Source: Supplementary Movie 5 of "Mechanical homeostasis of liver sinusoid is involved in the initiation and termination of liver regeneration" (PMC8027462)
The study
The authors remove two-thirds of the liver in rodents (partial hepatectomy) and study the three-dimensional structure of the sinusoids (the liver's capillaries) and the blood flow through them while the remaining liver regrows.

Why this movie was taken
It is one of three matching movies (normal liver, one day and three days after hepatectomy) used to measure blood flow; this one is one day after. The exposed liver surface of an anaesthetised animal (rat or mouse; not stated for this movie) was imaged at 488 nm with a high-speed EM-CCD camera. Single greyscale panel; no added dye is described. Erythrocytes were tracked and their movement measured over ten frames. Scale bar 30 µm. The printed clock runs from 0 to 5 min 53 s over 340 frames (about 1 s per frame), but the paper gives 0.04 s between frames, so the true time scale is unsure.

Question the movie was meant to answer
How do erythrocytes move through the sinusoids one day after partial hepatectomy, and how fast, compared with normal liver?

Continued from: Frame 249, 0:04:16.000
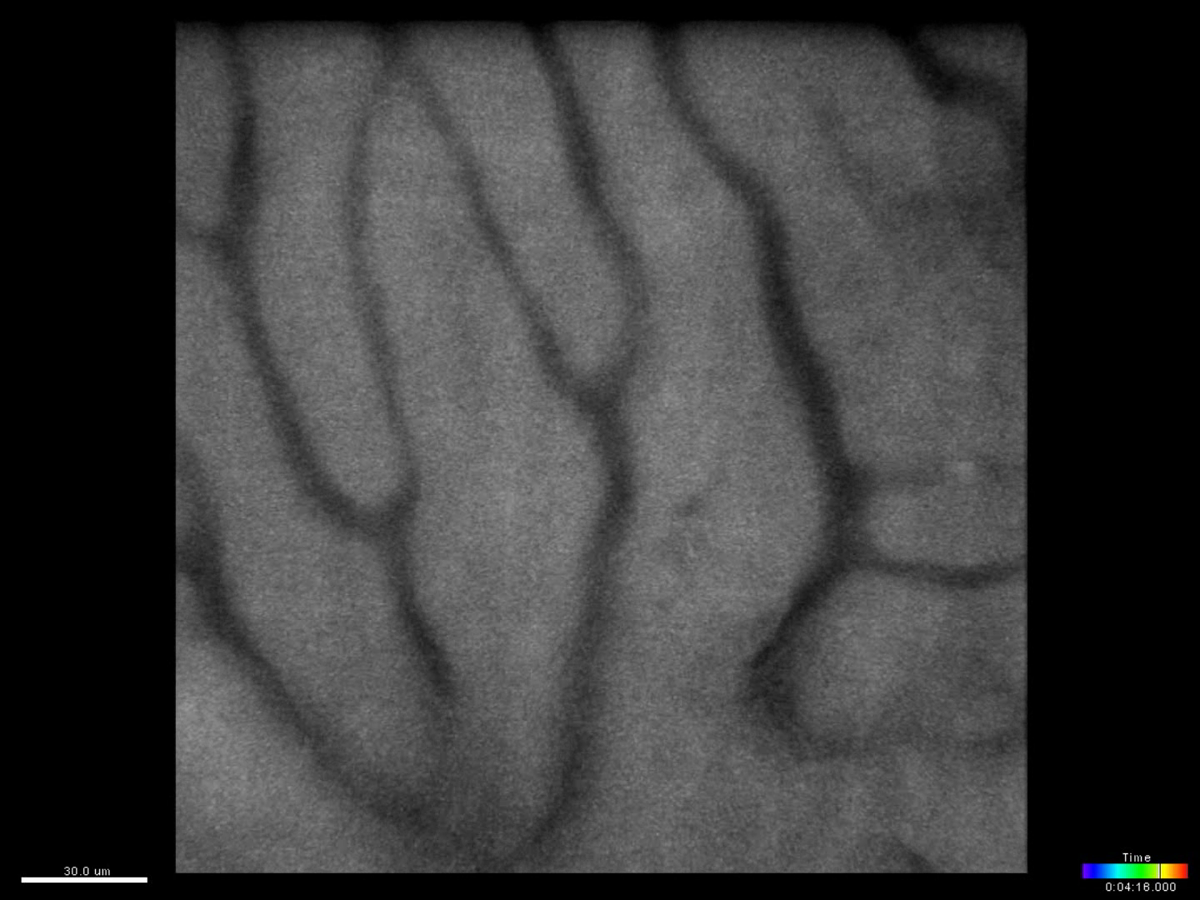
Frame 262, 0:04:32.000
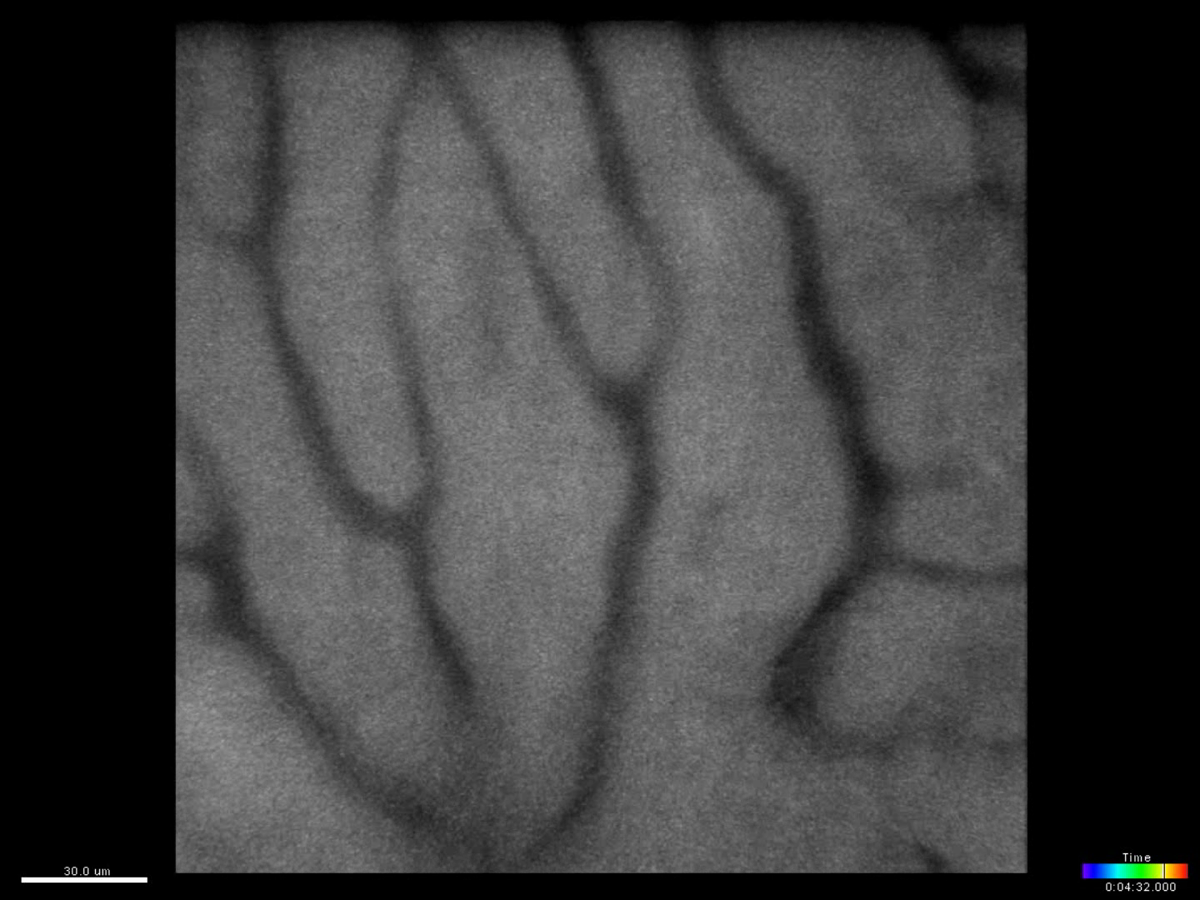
Erythrocytes keep flowing through the same open sinusoids, and the clearest change is in the thick right-hand one. A tightly packed group leaves the branch point and moves along the vessel, with the usual average step of about 14 µm per frame. As it reaches mid-vessel, the column there looks dense and visibly wider than its neighbours for about three frames. The widening holds its place while the cells pass, so it is probably a fixed irregularity of the lumen, outlined best when the column is full. The cells need not slow there. A plasma gap then follows along the same vessel.

In the trunk, a pale gap travels to the central Y-junction, so the junction pales and then darkens again. In the right limb, groups continue outward at 12–13 µm per frame; a dark group appears above the bend, and the column thins.

The tissue rests, then swings about 6 µm at the end, and faint hepatocyte patches sharpen, so focus may contribute to the late thinning. The widening shows before this swing.

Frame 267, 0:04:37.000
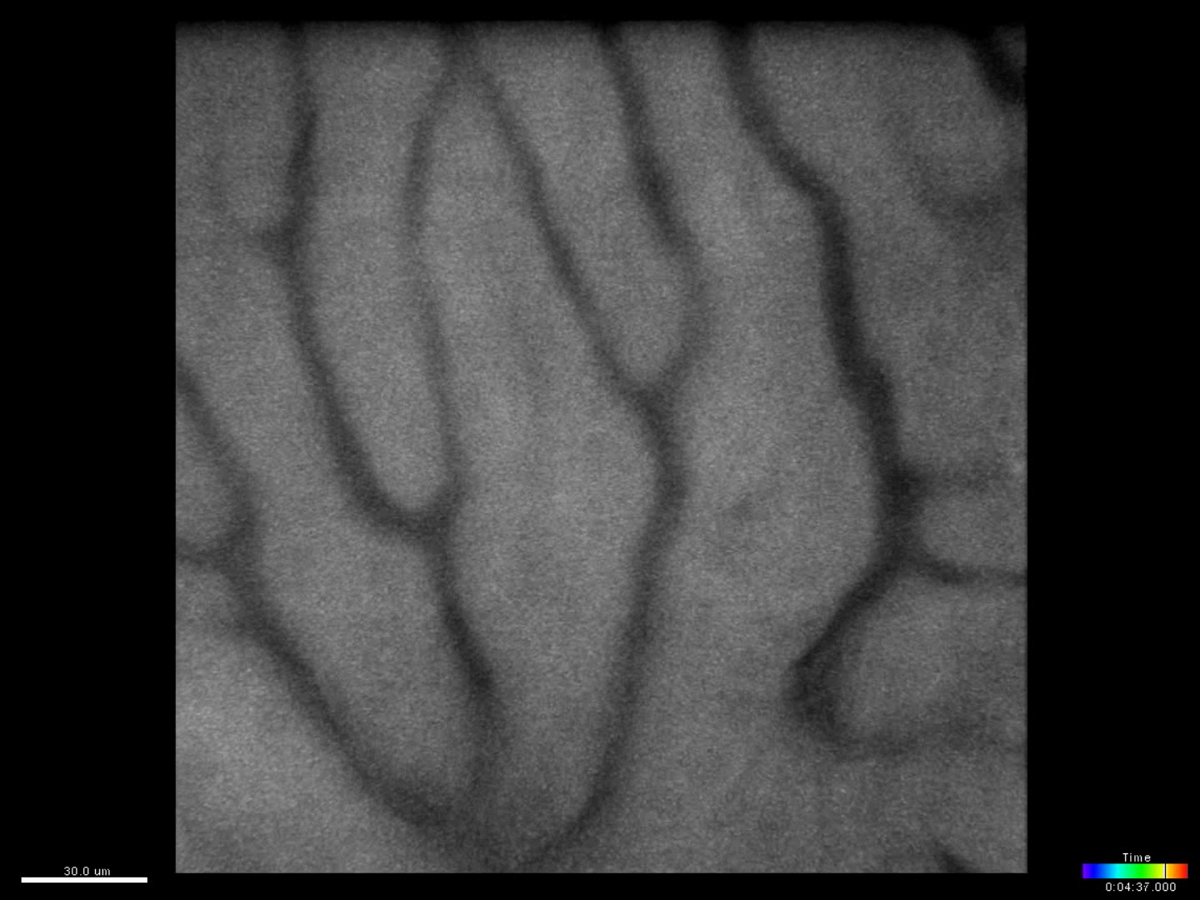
A broad plasma-rich stretch travels out along the right limb, and erythrocytes refill the limb behind it. The lower limb darkens while the bend is still pale, then the bend fills, and later a denser group stands above a paling bend. The stretch advances about 12 µm per frame, about 300 µm/s at the paper's interval, so this order records flow away from the central Y-junction. The last dark group also lies where the limb always looks denser, so lumen shape or depth adds to it.

In the thick right-hand sinusoid, blood still moves away from the branch point. A shoulder about 25–30 µm from that point is sharp, smooths out, then returns at the same place, as a fixed irregularity would when packed cells and thinner blood pass it.

The trunk below the slender sinusoid's lower junction, which had faded out, can now be followed to where neighbouring sinusoids converge. The tissue moves about 6 µm across the vessels, and a faint vessel elsewhere blurs, so a depth change probably revealed this connection; a newly opened channel is less likely.

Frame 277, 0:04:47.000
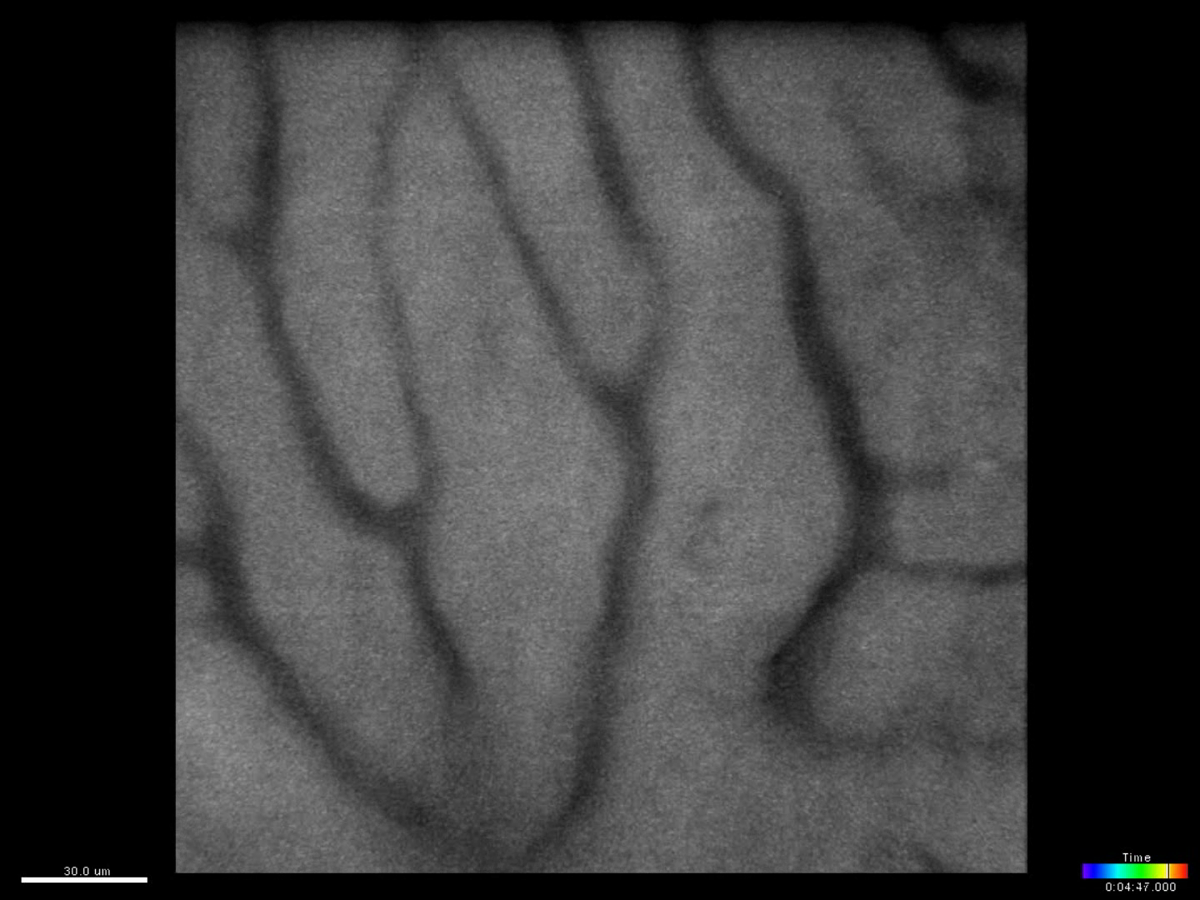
Blood keeps flowing in unchanged directions, and some of its density patterns travel while others stay fixed. In the right limb, groups move about 14 µm per frame away from the central Y-junction, and near the end a pale gap passes outward through the part above the bend. The limb still begins and ends with a darker stretch at the same spot above its bend, so vessel shape or depth probably helps set that contrast. In the slender sinusoid a dense group and then gaps travel away from its lower junction.

In the thick right-hand sinusoid, with flow away from the branch point at about 15 µm per frame, the shoulder persists at first, then softens into a smoother, evenly filled column. Looser erythrocyte packing could explain it, though a focus change may add to it.

The tissue reaches the far end of its swing, about 14 µm from rest, and then returns about 9 µm. The trunk below the slender sinusoid's lower junction fades again as an oval outline appears in the hepatocyte tissue, supporting a depth change over a newly opened channel.

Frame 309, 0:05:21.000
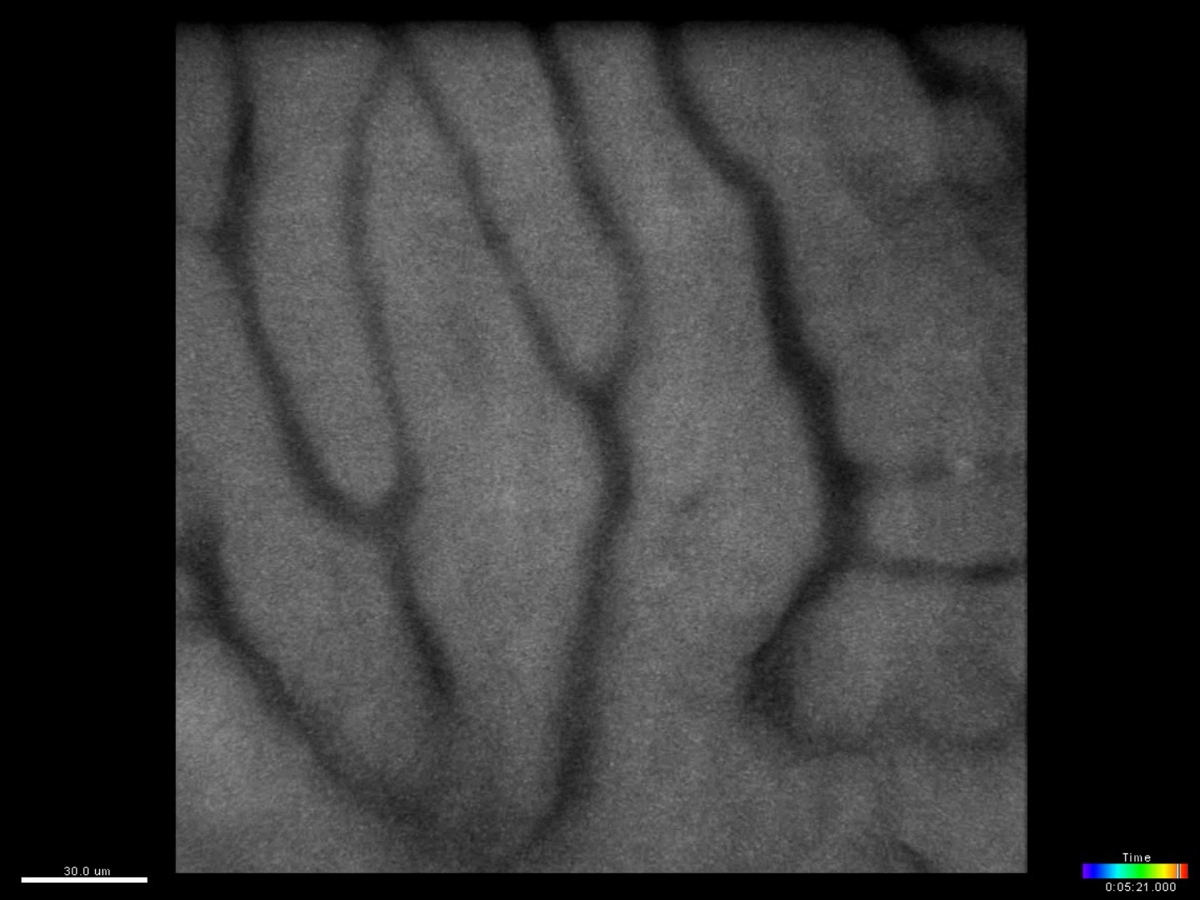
A plasma gap again arrives along the trunk and divides at the central Y-junction. Late in the interval it reaches the junction, then runs outward in the right limb and the thin branch together, and by the last frame it lies about 60 µm along the limb and about 40 µm along the branch. Both daughters therefore receive blood from the trunk. Earlier gaps and groups pass along the limb in the same way, about 12–13 µm per frame, which is why it alternates between denser and more even.

In the thick right-hand sinusoid, a dense group runs its whole visible length away from the branch point, followed later by a gap. The shoulder reappears at the same distance from the branch point and stays, which supports a fixed irregularity that shows best when cells are tightly packed. The slender sinusoid ends darker along its length, which suggests that more erythrocytes entered it, although focus could contribute. The thin branch's dark stretch varies in place.

The tissue settles about 5 µm early, then rests, so motion cannot explain the later traffic. Flow is as fast as before, about 300–400 µm/s at the paper's interval.

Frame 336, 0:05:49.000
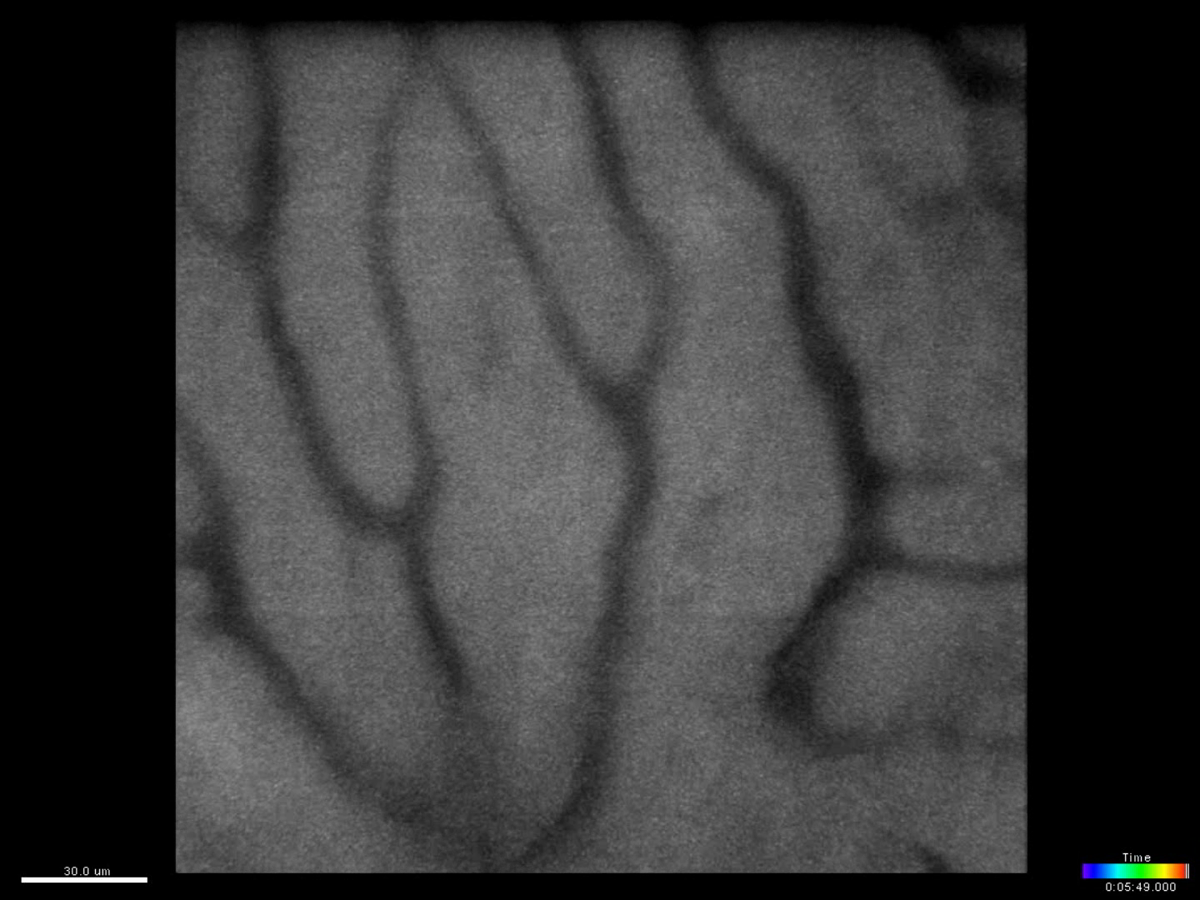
Erythrocytes keep streaming through open sinusoids, with no lasting change in filling or direction. The columns are fairly even at first. Later a dense group enters the right limb from the central Y-junction and passes through the bend into the part above, about 12–13 µm per frame, with thinner blood behind it. Plasma gaps also travel out along the thin branch, which ends paler, and along the thick right-hand sinusoid away from its branch point.

The thick sinusoid's shoulder softens midway and reappears at its usual distance from the branch point, and the denser stretch above the right limb's bend keeps its place. Both favour passing cells superimposed on fixed vessel shape or depth.

The tissue rests until a late swing of about 6 µm, so motion cannot explain the earlier traffic, though focus may contribute to the final thinning. That swing brings into view side branches joining the two leftmost sinusoids, which are therefore not newly formed.

Perfusion is sustained one day after resection, at about 300–450 µm/s if the paper's interval holds. These frames alone cannot show the difference from normal liver.

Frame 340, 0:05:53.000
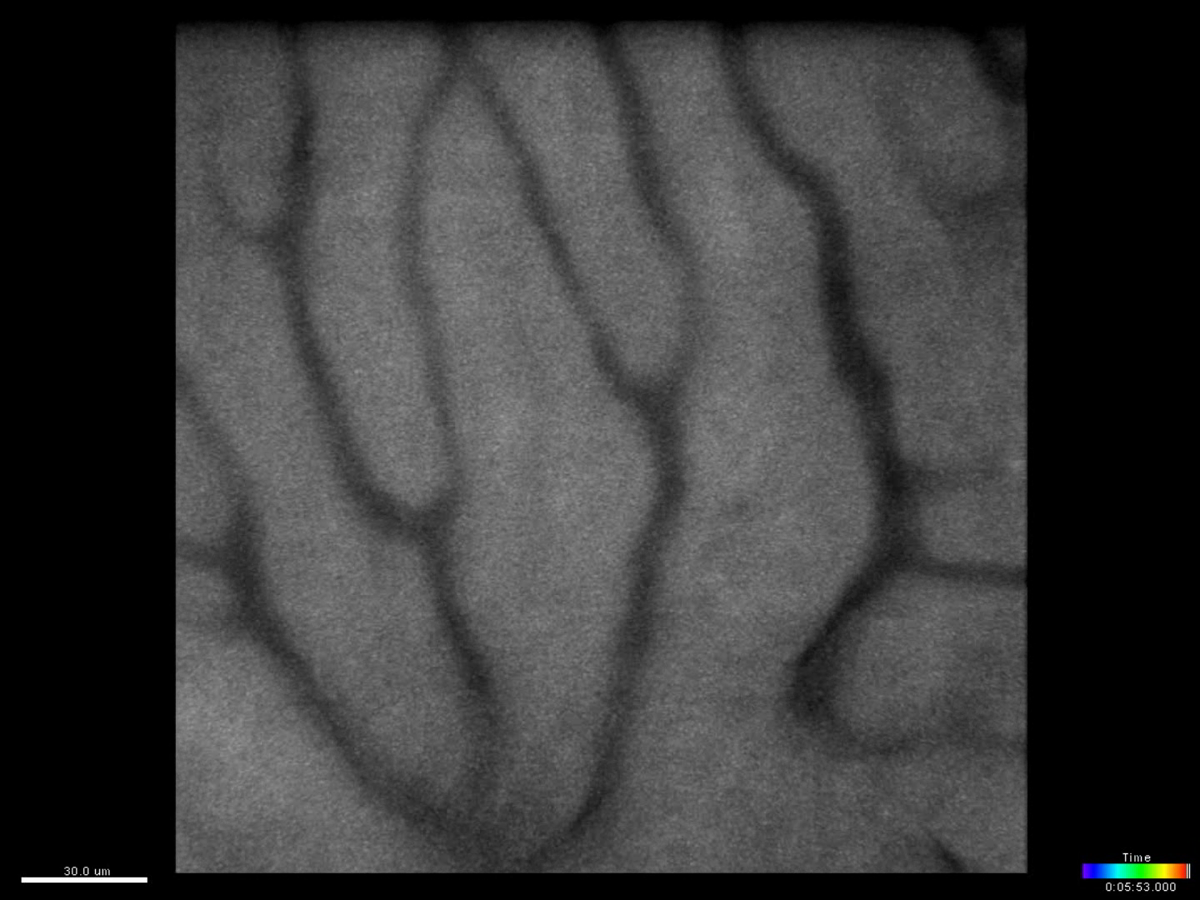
Erythrocytes keep flowing through the same open sinusoids to the end of the recording. In the thick right-hand sinusoid, a densely packed group lies near the usual shoulder and then moves farther from the branch point in successive frames, about 13 µm per step or 325 µm/s at the paper's interval. It follows the direction seen throughout. In the right limb, a dense group passes out of view at the far end, and the limb pales around its bend without breaking. In the thin branch, the darker patch beside the central Y-junction is probably a fresh group entering from the trunk, since blood in this branch moves away from the junction.

The tissue swings about 7 µm, another breath-like movement across the vessels. The trunk below the slender sinusoid's lower junction again becomes traceable to the convergence, so this recurring link probably reflects depth, not vessel growth.

The remnant is therefore continuously perfused, with steady flow directions and fast-moving blood. The absolute speed rests on the paper's frame interval, and a difference from normal liver cannot be judged here.

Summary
One day after two-thirds hepatectomy, the remnant's sinusoids carry blood quickly and steadily between hepatocyte plates. Contrast is probably haemoglobin absorption against hepatocyte autofluorescence. Single erythrocytes are not resolved, but dense groups and plasma-rich gaps travel along every traced vessel, and each vessel keeps one direction from 0:00 to 5:53.

Blood spreads from the convergence where several sinusoids meet. The trunk feeds the central Y-junction, which divides the flow between the right limb and the thin branch. The slender sinusoid carries blood away from its lower junction, and the thick right-hand sinusoid away from its branch point. The clearest passage is a plasma gap that runs along the trunk and reaches the junction at 3:17, then enters both daughters, with a dense group following it up the right limb by 3:28. Two gaps also cross the thick sinusoid shortly after 2:29.

No sinusoid stayed closed; the near-break at 1:00 refilled within a frame. Some dark stretches never move, probably because of lumen shape or depth. The tissue swung 9–15 µm and back about every 70 frames, probably with breathing, and was on its fifth swing at the end.

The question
The movie shows direction and displacement per frame well. Groups and gaps move about 12–13 µm per frame in the right limb, 14 in the thin branch and thick sinusoid, 16 in the slender one and 19 in the trunk. One thin side branch is slower, about 6 µm. At the paper's 0.04 s interval, the main vessels carry blood at about 310–470 µm/s. The clock would give only 12–19 µm/s and more than a minute per breath. Blood moves twice as far wherever the clock skips a second, so the clock probably counts images, and 0.04 s is much more credible. Intravital work in rats found about 200 µm/s in normal sinusoids and 500 µm/s after 70% hepatectomy (PMC4629903).

In the matching normal movie, separate erythrocytes are visible and patterns move about 4–11 µm between distinct images. In the day-three movie they move about 5–12 µm per frame. If all three share one interval and their scale bars are right, flow is fastest at day one, about 1.6 times normal in these samples. The normal movie shows no clock reading and repeats each image three times, so this ratio is provisional, and each movie is one field.

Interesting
1. The thick sinusoid has a step in its outline about 25–30 µm from its branch point, present throughout. Groups pass it without an obvious stop. It could be a local widening, an endothelial nucleus or an attached cell. I am fairly sure it is fixed. Plasma dye with endothelial and Kupffer-cell labels in three dimensions would distinguish these.

2. At the Y-junction, speed multiplied by width squared gives the right limb nearly 60% of the outflow, and the two daughters together nearly match the trunk. Erythrocytes and plasma may still divide unequally, so neighbouring hepatocytes might receive different oxygen supplies. Confidence is low, because the limb's pale bend carries the same blood as its darker part and probably reflects depth. Labelled erythrocytes plus plasma dye would measure local haematocrit.

3. Breathing moves the tissue by about 10 µm, yet speed along the vessels is much the same during swings and pauses. High portal inflow after resection may keep sinusoidal flow steady despite changing venous pressure. Confidence is low to moderate, since only about five swings were seen. Recording portal and central venous pressure with faster imaging would test it.

